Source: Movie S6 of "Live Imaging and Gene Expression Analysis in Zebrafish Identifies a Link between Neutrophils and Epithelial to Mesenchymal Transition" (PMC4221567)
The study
The authors express oncogenic HRasV12 in scattered epidermal cells of living zebrafish larvae, film these cells and the innate immune cells around them, and test how inflammation, and signalling through the chemokine receptor Cxcr2, relate to epithelial to mesenchymal transition.

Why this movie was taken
It is part of the basic description of how macrophages behave around HRasV12 cells; a companion movie films cells expressing wild-type HRas as the control. The larva is an anaesthetised 3.5 days post fertilization Tg(mpeg:Dendra) zebrafish, imaged in the trunk epidermis. Macrophages carry Dendra (green). Epidermal cells with mosaic expression of RFP-HRasV12 from the krt4 promoter are magenta; the tagged protein is reported to localise to the membrane. The frames show a large main view with narrow strips above and at right, which appear to be side views of the same volume (not explained in the text). Spinning disk confocal, one frame every 2 min, printed clock 0 to 28 minutes. No scale bar.

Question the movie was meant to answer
How do macrophages behave around epidermal cells expressing HRasV12, in position, movement and contact, over about half an hour?

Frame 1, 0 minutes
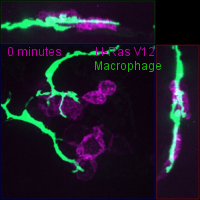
The larval trunk skin is a thin epithelium, at this age typically a flat outer layer over basal keratinocytes. Tissue macrophages patrol it, extending and retracting actin-driven processes to sample cell surfaces and engulf debris or dying cells. Here scattered epidermal cells carry HRasV12, a Ras locked in its GTP-bound state that keeps growth and motility signalling on. The movie asks whether macrophages pass by these cells, linger, touch them or engulf them.

At the start, two macrophages are already at the HRasV12 cells, so recruitment, if it occurred, preceded filming. Both are strongly elongated and branched. One splays its end across two adjoining HRasV12 cells and sends a thin process along what looks like their border; the other ends in a small fork over a rounded HRasV12 cell. In the side views macrophages and HRasV12 cells share nearly the same depth, which supports close apposition, though projected overlap cannot prove membrane contact. No macrophage visibly contains a whole HRasV12 cell.

RFP-HRasV12 outlines the cells unevenly: some are round or teardrop-shaped, others polygonal with faint, flatter neighbours. The rounding may reflect loosened epithelial organisation, but division, extrusion or dying could look similar, and the wild-type HRas control is needed to attribute either shape or macrophage attention to oncogenic signalling.

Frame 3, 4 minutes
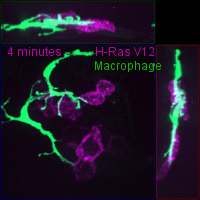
Both macrophages are probing while their cell bodies stay nearly in place, redistributing their arms toward the paired HRasV12 cells. The upper macrophage withdraws its long arm on the side away from the pair, yet keeps its branched end there: the process along the pair's border persists for all 4 minutes, neighbouring fingers bend over both cells, and by 4 minutes a new finger reaches the teardrop-shaped HRasV12 cell.

The lower macrophage thickens its earlier stub into an arm that by 2 minutes reaches the pair, where it meets or crosses a process of the upper macrophage, and then forks. Shared Dendra labelling cannot tell touching from crossing. Its opposite end thins and draws back to the edge of the rounded HRasV12 cell, so that contact was brief. A ruffled side branch near the polygonal cells comes and goes within about 4 minutes, and another then appears facing away from them.

This turnover probably reflects local actin assembly, with contacted branches stabilised by adhesion or surface cues, though undirected surveillance remains possible. The HRasV12 cells barely change, except that the teardrop-shaped cell's tip sharpens between 0 and 2 minutes, before the finger lies on it. None is engulfed.

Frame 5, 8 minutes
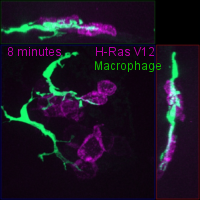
The macrophages are redistributing their contacts among the HRasV12 cells rather than leaving. The upper macrophage's finger at the teardrop-shaped cell forks by 6 minutes, and by 8 minutes one long process follows that cell's margin, lying within its depth in the side view. Meanwhile its process along the pair's border, intact at 6 minutes, shortens sharply by 8, so that contact was long-lived but not fixed. Its far arm keeps retracting.

The lower macrophage still meets or crosses the upper one beside the pair at 6 minutes, then thins that arm to a faint strand by 8. It re-extends over the rounded HRasV12 cell, splitting into two thin branches. Its withdrawal there was therefore a pause, and returning suggests repeated sampling. Toward the polygonal cells it pushes out a broad, sheet-like protrusion that narrows to a thin, knobbed process within 2 minutes, probably as branched actin gives way to a narrower core.

The teardrop cell keeps its taper, with no further lengthening toward the process, so nothing here shows the macrophage pulling on it. No cell is engulfed.

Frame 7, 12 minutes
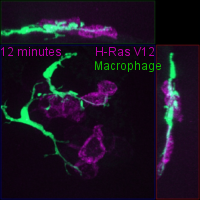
The upper macrophage is enlarging its contact with the teardrop-shaped HRasV12 cell. By 10 minutes the process along that cell's margin reaches the far end and branches; by 12 it turns the corner toward the adjoining round cell, thin but continuous. Following the contour suggests guidance by adhesion or by the space between cells. It encloses only part of the margin, with no cup closing over the cell, so this looks like surface contact, not engulfment. Meanwhile its fingers over the pair thin to strands with bulbous tips, probably as cytoplasm drains back.

The lower macrophage regrows an arm past the pair, where it hooks beside a very faint HRasV12 cell. Over the rounded cell its fork advances to the far edge by 10 minutes and looks thinner and shorter by 12, while both side branches shorten. The tissue is drifting in depth, and this tip and the rounded cell now lie at the limit of the imaged volume, so the apparent shortening may be partly hidden reach.

Both cell bodies stay put, so the macrophages are exploring with their arms. The HRasV12 cells keep their positions, though the polygonal one begins to lose its sharp corners; twelve minutes of touching has not visibly dislodged any.

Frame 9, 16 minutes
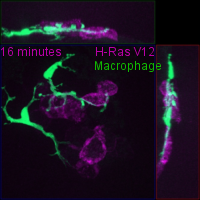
The upper macrophage is renewing its contact with the paired HRasV12 cells. Its fingers there remain short at 14 minutes, but by 16 two thin processes curve over one cell of the pair, one bending into a nearly closed loop. The thinning seen earlier was therefore not a lasting withdrawal. The loop could trace a cell contour or begin a phagocytic cup; it surrounds only a small area and appears in one frame, so engulfment is not shown. The process along the teardrop-shaped cell persists, suggesting stable adhesion, while one tip extends outward beyond that cell and another advances toward the adjoining round cell.

The lower macrophage's fork near the rounded HRasV12 cell shrinks to the edge by 14 minutes and to faint wisps short of it by 16. It may be withdrawing again, but arm and cell lie where the drifting tissue leaves the imaged depth, so part of the loss may be cropping. It keeps a slender branch toward the polygonal cells, and sends a branched arm away from them all. Probing is thus not aimed solely at HRasV12 cells.

The polygonal HRasV12 cell continues to round its lower outline while keeping its narrow neck, without a visible macrophage arm on it; its own contractility could do this.

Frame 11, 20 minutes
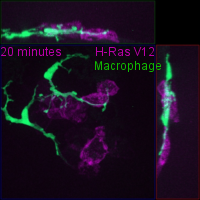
The upper macrophage has not closed a phagocytic cup: the loop over the paired HRasV12 cells opens into separate, knobbed fingers by 18 minutes, and these fork by 20. It was therefore probably two processes briefly meeting or crossing. Its process along the teardrop-shaped cell persists and by 18 minutes runs farther over the adjoining round cell, while the outward tip holds its length. Its far arm reverses its earlier retraction and grows away from the HRasV12 cells. Lasting contact at one end thus coexists with exploration at the other.

The lower macrophage gathers its wisps into one arm that reaches the rounded HRasV12 cell's edge at 18 minutes, then leaves only a thin thread by 20. Steady depth drift is carrying that cell out of the imaged volume, so its dimming and some of the arm's loss may be cropping. The branch toward the polygonal cells also disappears. Near the pair, its other arm appears to touch a process of the upper macrophage at 18 minutes, then loses its fork and separates by 20. Because an earlier meeting there lasted from 2 to 6 minutes, contact need not trigger withdrawal. No HRasV12 cell is engulfed.

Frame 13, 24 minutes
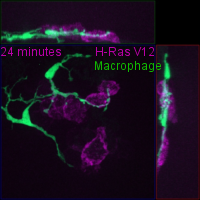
The two macrophages are reconnecting with each other while still sampling HRasV12 cells. By 22 minutes the lower macrophage's arm meets a process from the upper one beside the pair, as it did at 2 to 6 and at 18, and by 24 a branch from its other arm joins them in an open lattice. Repeated, sustained meetings argue that contact does not by itself repel them. Shared Dendra labelling hides where one cell ends, and some branches may cross at different depths, so fusion or exchange cannot be inferred.

The lower macrophage also rebuilds its thread into an arm directed at the rounded HRasV12 cell. It ends short of what is still visible of that cell, most of which has drifted out of the imaged depth, so renewed contact is not shown. Over the pair, the upper macrophage's fingers dwindle to a few, and its far arm peaks in regrowth at 22 minutes.

Between 22 and 24 minutes, the teardrop-shaped HRasV12 cell blunts its tapered end, shortening there by less than a tenth of its length. The macrophage process remains along its margin, so contact alone does not maintain the taper; a fluctuation in tension or the cell's own contractility could explain it. No engulfment is visible.

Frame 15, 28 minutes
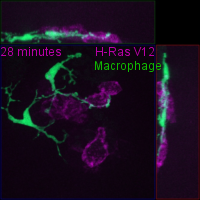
The macrophages are still exploring with their arms at the end of filming, their cell bodies nearly where they began. The upper macrophage starts drawing its process back from the round HRasV12 cell at 26 minutes and has nearly cleared it by 28, but keeps it along the adjoining cell's margin, where the tip thickens. That contact has outlasted most others, so local adhesion is plausible. The teardrop-shaped cell becomes pointed again, so its blunting was temporary. The macrophage's side branch facing no bright HRasV12 cell sprouts twigs, so branching is not confined to contacts.

Part of the lattice between the macrophages comes apart by 26 minutes as one lower-macrophage branch withdraws; the other arm still appears to meet the upper cell at 28. Its arm toward the rounded HRasV12 cell, now almost out of the imaged depth, thins to a thread while new branches sprout behind the tip, one toward the pair.

The pair keeps its shared border. A small RFP-channel speck sits in the upper macrophage's body and at its depth in the side view. Similar specks were in both macrophages from the first frames, so it may be earlier ingested material or autofluorescence, and does not show new uptake. No whole-cell engulfment is visible. Contact is thus repeated and sometimes lasting, but its link to oncogenic signalling needs the wild-type HRas comparison.

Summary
Skin macrophages survey neighbouring cells with arms that are probably extended and withdrawn by actin turnover. Here two Dendra-labelled macrophages keep their cell bodies almost in place for 28 minutes while remodelling their arms around HRasV12 cells. At 0 minutes both already overlap such cells. The upper macrophage withdraws its far arm until about 14 to 16 minutes, regrows it by 22, and shortens it again by 28. By 8 minutes it lays a process along the teardrop-shaped cell, which persists to 28. Its fingers over the paired cells come and go, and an apparent loop at 16 has opened by 18. The lower macrophage repeatedly reaches toward the pair and the rounded cell, and its arm meets or crosses the upper macrophage at 2 to 6, at 18 and again from 22. The teardrop-shaped cell blunts slightly at 24 and is pointed again by 28.

The tissue drifts steadily in depth, carrying the rounded cell out of the imaged volume. That cell's late disappearance, and some of the arm loss there from about 10 minutes, may therefore be cropping.

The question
Partly answered. In this larva, macrophages stay beside HRasV12 cells and probe them repeatedly with nearly stationary bodies. Contacts range from about two minutes to at least 20 (the process seen from 8 to 28), and the side views support close apposition without proving membrane contact. In other zebrafish larvae, leukocytes probe HRasG12V-transformed skin cells, often for over 2 hours, and macrophages can engulf them whole (PMC3001901). Here no whole-cell engulfment is visible; small RFP-channel specks in both macrophages from the start leave earlier uptake of fragments open. Arms also extend away from bright HRasV12 cells, so probing is not exclusive to them. In the companion wild-type HRas movie the one visible macrophage lies apart from the bright cells and changes shape less. Arrival was not filmed, unlabelled cells are invisible, and only two macrophages appear here against one there, so preference and dependence on oncogenic Ras need more larvae.

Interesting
1. The upper macrophage's process follows the teardrop-shaped cell's contour from 8 to 28 minutes, through that cell's brief blunting and re-tapering. It could mark adhesion or a gap between cells. Persistence is clear; the cause is uncertain. Test with a membrane label in all epidermal cells, actin and integrin reporters, and wild-type HRas cells.

2. The pair and the teardrop-shaped and round cells lie on opposite sides of the macrophage layer in the side views. Macrophages may be threading between epidermal layers, both of which can express a krt4 reporter (PMC6778804), or HRasV12 cells may have shifted depth. I am fairly sure of the arrangement, not of which side faces outward. Test with periderm, basal-cell and laminin labels.

3. The polygonal HRasV12 cell gradually loses its corners, mostly between about 8 and 18 minutes, and becomes pear-shaped with a smooth neck, without visible sustained macrophage contact. This could be intrinsic contractility, migration or early extrusion. The shape change is fairly clear, though drift may contribute, especially from 16 minutes as its lower edge nears the limit of the volume. Test by longer imaging with a myosin reporter, with and without macrophage depletion.

